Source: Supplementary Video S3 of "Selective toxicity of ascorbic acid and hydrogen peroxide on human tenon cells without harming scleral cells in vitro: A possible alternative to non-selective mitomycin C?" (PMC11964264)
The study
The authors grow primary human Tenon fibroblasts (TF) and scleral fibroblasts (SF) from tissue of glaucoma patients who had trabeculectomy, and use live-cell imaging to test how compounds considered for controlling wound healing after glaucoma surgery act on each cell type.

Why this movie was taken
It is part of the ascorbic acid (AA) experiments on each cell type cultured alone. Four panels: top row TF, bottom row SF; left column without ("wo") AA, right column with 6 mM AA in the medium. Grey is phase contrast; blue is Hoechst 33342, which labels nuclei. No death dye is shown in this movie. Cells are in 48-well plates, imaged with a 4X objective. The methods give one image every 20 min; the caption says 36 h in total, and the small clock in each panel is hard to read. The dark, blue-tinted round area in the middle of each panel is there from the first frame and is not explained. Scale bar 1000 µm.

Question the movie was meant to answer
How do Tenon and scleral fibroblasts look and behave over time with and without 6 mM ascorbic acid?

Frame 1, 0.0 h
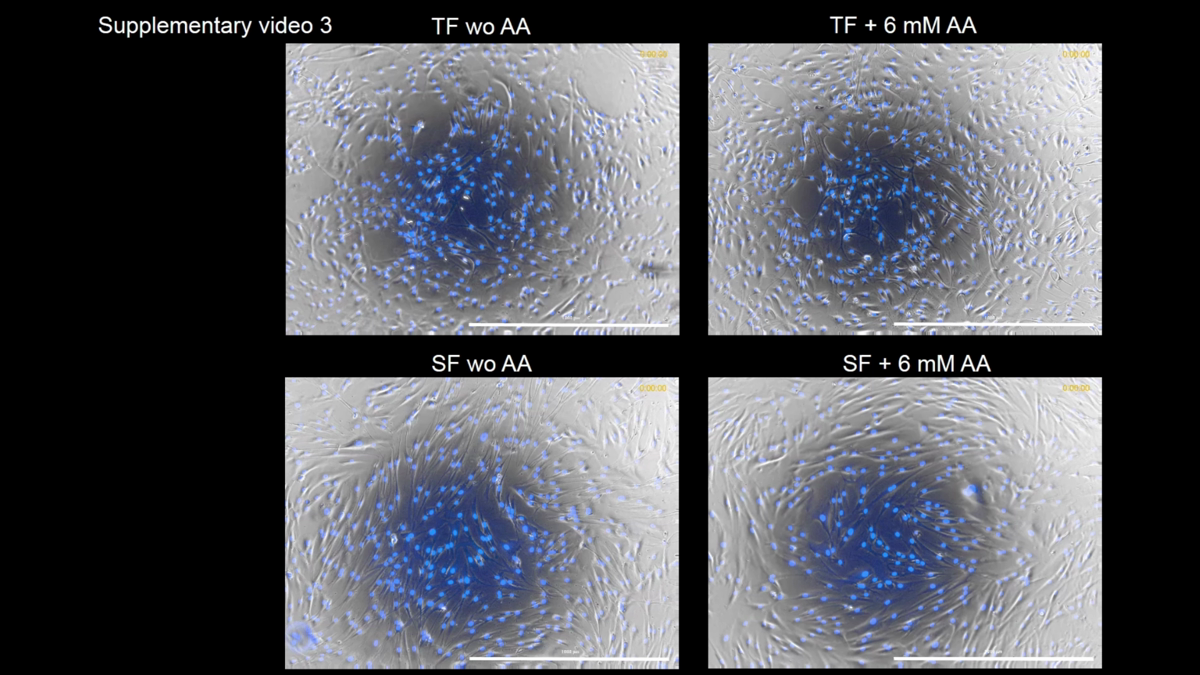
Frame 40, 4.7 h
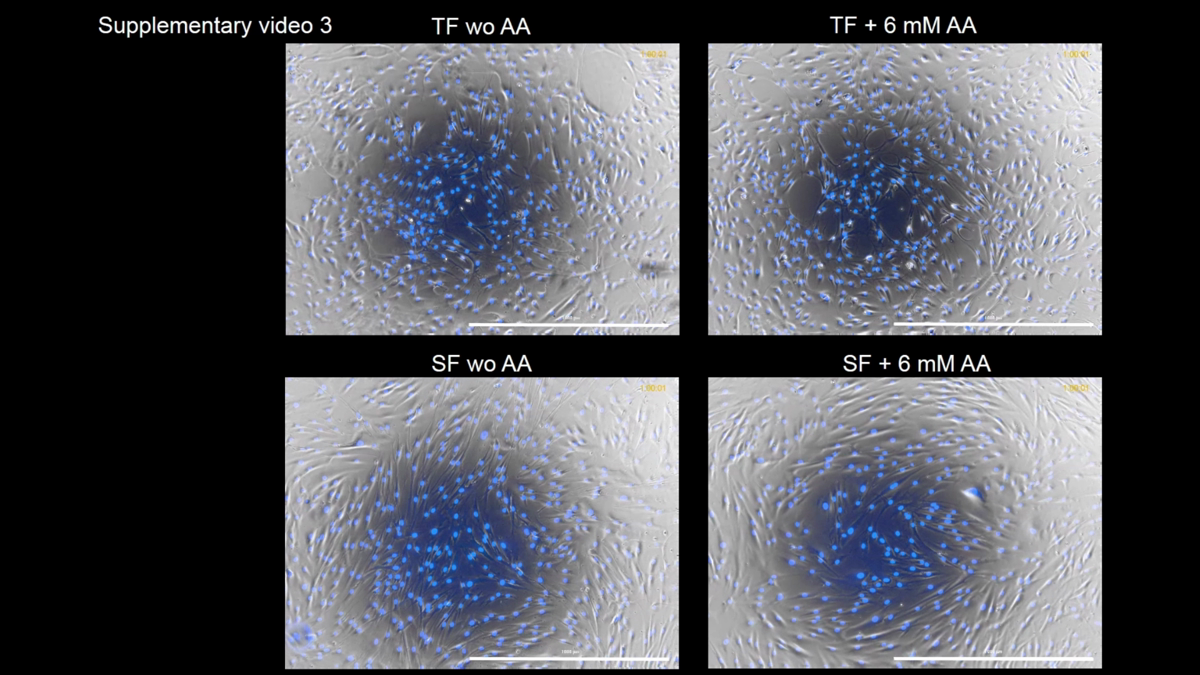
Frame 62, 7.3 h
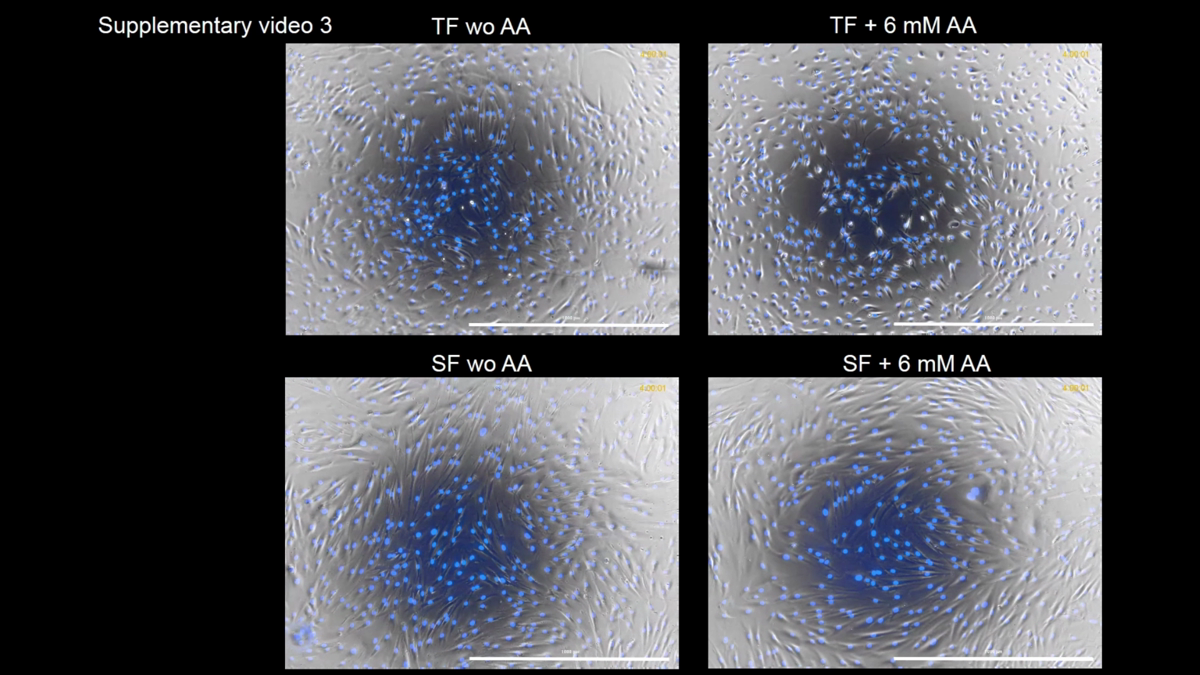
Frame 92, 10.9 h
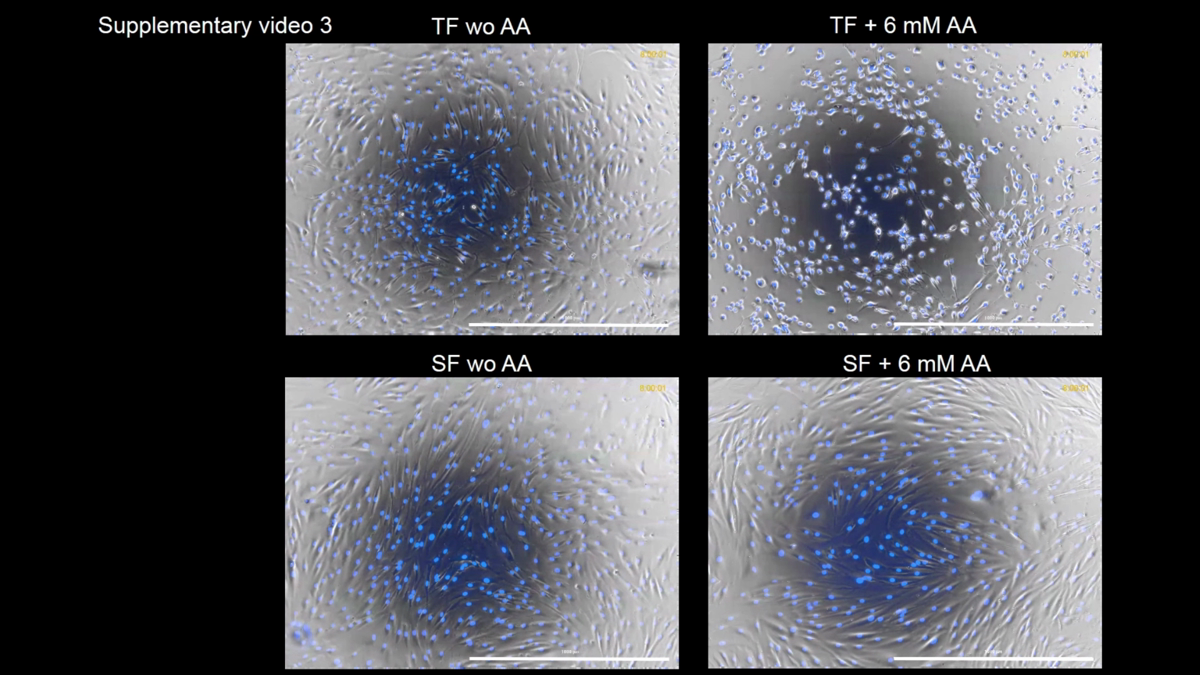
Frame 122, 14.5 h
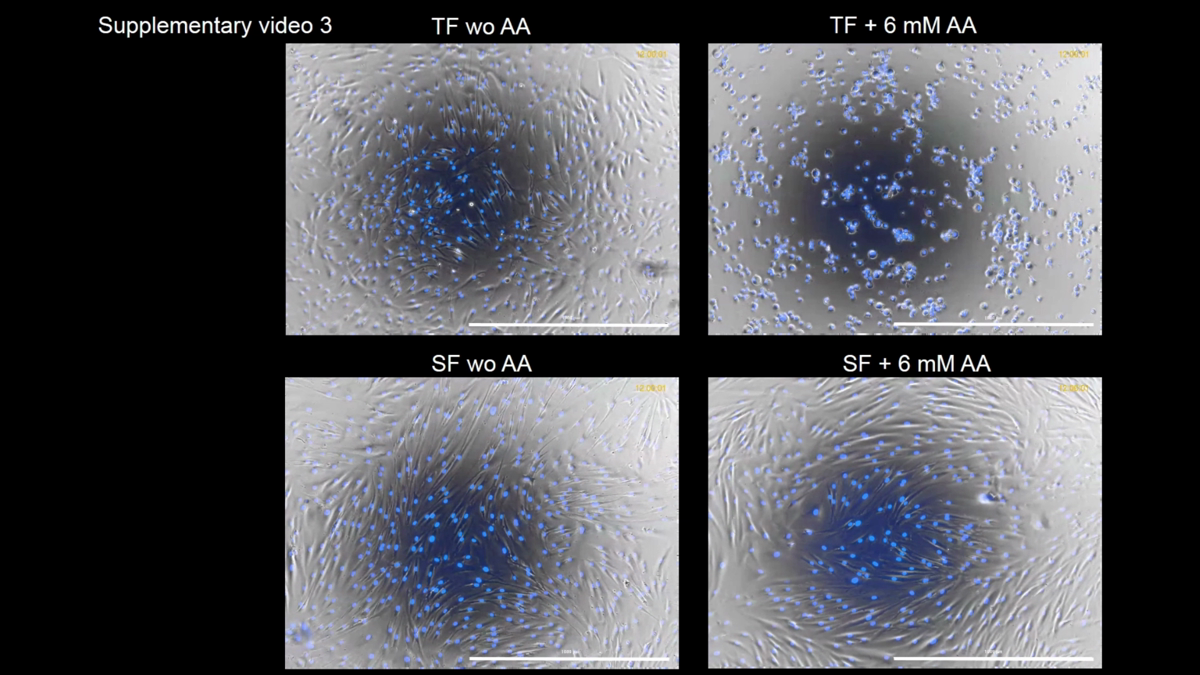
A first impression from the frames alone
Selective, slowly progressing collapse of Tenon fibroblasts while scleral fibroblasts at the same nominal dose stay spread. Seen: treated Tenon cells retract, round, clump and later dim over about 1:00 to 12:00 on the panel clocks. Treated scleral cells stay long, aligned and mobile to 36:00, and both untreated layers stay attached. Established: millimolar ascorbate can generate hydrogen peroxide in culture, and catalase activity helps set resistance. Inference: Tenon cells have weaker peroxide clearance. Each panel is a separate well, so a difference in the actual peroxide level is not excluded here, although the co-culture movies argue against it. This is the main answer to the study's question, so it matters more than it surprises.

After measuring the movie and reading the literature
Vitamin C kills Tenon cells, spares scleral cells
At the same high vitamin C dose, cells from the eye's Tenon layer shrink, round up and die within about half a day while cells from the sclera stay spread and moving, which is the main result the source paper already reports.

In this movie one of one Tenon wells in 6 mM ascorbate collapses; the one treated scleral well and the two untreated wells do not. On the printed clock, treated Tenon cells lose their long shape over the first hours, are mostly rounded by 8 h, and are clumped, dim and almost still by 12-15 h. Phase brightness from rounding peaks near 7.5 h, then falls below its starting level. Treated scleral cells become slightly more aligned and keep moving to 36 h. The first 34 frames are a held image and many later ones are duplicates, so timing must come from the clock. Blue nuclear fading is not evidence of death, because untreated Tenon nuclei fade too.

The selectivity repeats in two of two shared ascorbate wells. At 6 mM, propidium iodide spots rise from 6 to about 200 on the Tenon side and from 7 to at most 19 on the scleral side; most Tenon rounding is visible by 9:40, before most dye uptake. This answers the first reader's caveat about separate wells. At 4 mM it appears again and catalase abolishes it; added peroxide gives the same order and catalase again rescues. Mitomycin C reverses the order in two of two wells.

So a need for peroxide is shown, by the paper's own experiments. Weaker Tenon tolerance of peroxide is seen in one movie and plotted in the paper. That lower catalase is the cause is untested: catalase protein is about a third to a half of scleral in three of three patients, but I found no peroxide measurement, enzyme activity, or catalase knockdown or overexpression. Selectivity is also limited by dose: at 600 uM peroxide about 0.85 of scleral cells die too.

All of this is the paper's headline, with this movie cited and time courses from six patients. The nearest other paper I opened had already shown by knockdown in a cancer line that catalase sets ascorbate resistance. Nothing of the claim is left as new. It is real and ordinary.

One loose end remains. Tenon death at 4 mM in co-culture is faster than at 6 mM in co-culture and far more complete than at 4 mM in monoculture, which sits badly with the suggestion that scleral neighbours delay death. In that well death reaches the dense corner last (rho 0.57, but 0.23 after removing position). A similar order was not clear in the other two ascorbate wells, so a well gradient is as good an explanation. Replicate wells at several seeding densities would decide.

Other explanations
1. Different peroxide level in separate wells. For: S3 panels are separate wells. Against: 2 of 2 shared ascorbate wells agree. Under 5% as the whole story.
2. Acid pH. Against: HCl control at pH 6.8 harmless. Under 3%.
3. Hoechst toxicity. Against: same curve with and without Hoechst. Under 3%.
4. SF generally hardier. Against: SF die before TF in 2 of 2 mitomycin wells, e.g. at frame 276 about 0.76 SF against 0.36 TF after the 5 min dose. Under 5%.
5. Other defences or conditions: GPx/peroxiredoxin, labile iron, ascorbate uptake, cell size or density. For: untested; the Fenton/ferroptosis route is only proposed by the authors. About 40-45% as the main or an equal contributor.
6. Imaging artefact. Against: the change is in phase shape, with control panels shown beside it; duplicated frames affect timing only. Under 2%.

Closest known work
PMC11964264 (opened): the source; same observation and same proposed mechanism. Nothing of the first reader's claim is left as new.
PMC3404974 (opened in part), nearest other paper: ascorbate resistance in cancer lines tracks catalase activity, benign fibroblasts and endothelial cells are resistant, and catalase knockdown in one line (BT-20) sensitises. Same principle, with the knockdown the source lacks; differs in cell type and in EC50 (fibroblasts 38.6 mM after 14 h). Its reference list names Peterkofsky & Prather 1977 (ascorbate toxic to cultured fibroblasts through peroxide) and Sestili 1996 (rescue by catalase or co-cultured cells); titles only, not opened.
PMC4165285 (search result only): low catalase cannot fully explain selective killing; supports rival 5.
PMC6952413 (search result only): seeding density and ascorbic acid-2-phosphate toxicity in adipose stem cells; nearest lead for the side observation, not opened.

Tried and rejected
Regional onset grid in S3 treated TF against starting density: rho -0.13, p 0.55, half-times 0 to 9.3 h, too noisy to use. Protection of TF nearest the SF strip: not seen; in S5 the gap-facing TF die first, in S4 x-bins rise together, in S6 no x trend. Nuclear area and blue intensity as death readouts: rejected, confounded by fading and haze. Pixel totals of red and yellow outlines used only as fractions, because intro frames are drawn fainter. Raw blot loading looks uneven in places; the authors normalise to total protein, so not pursued.

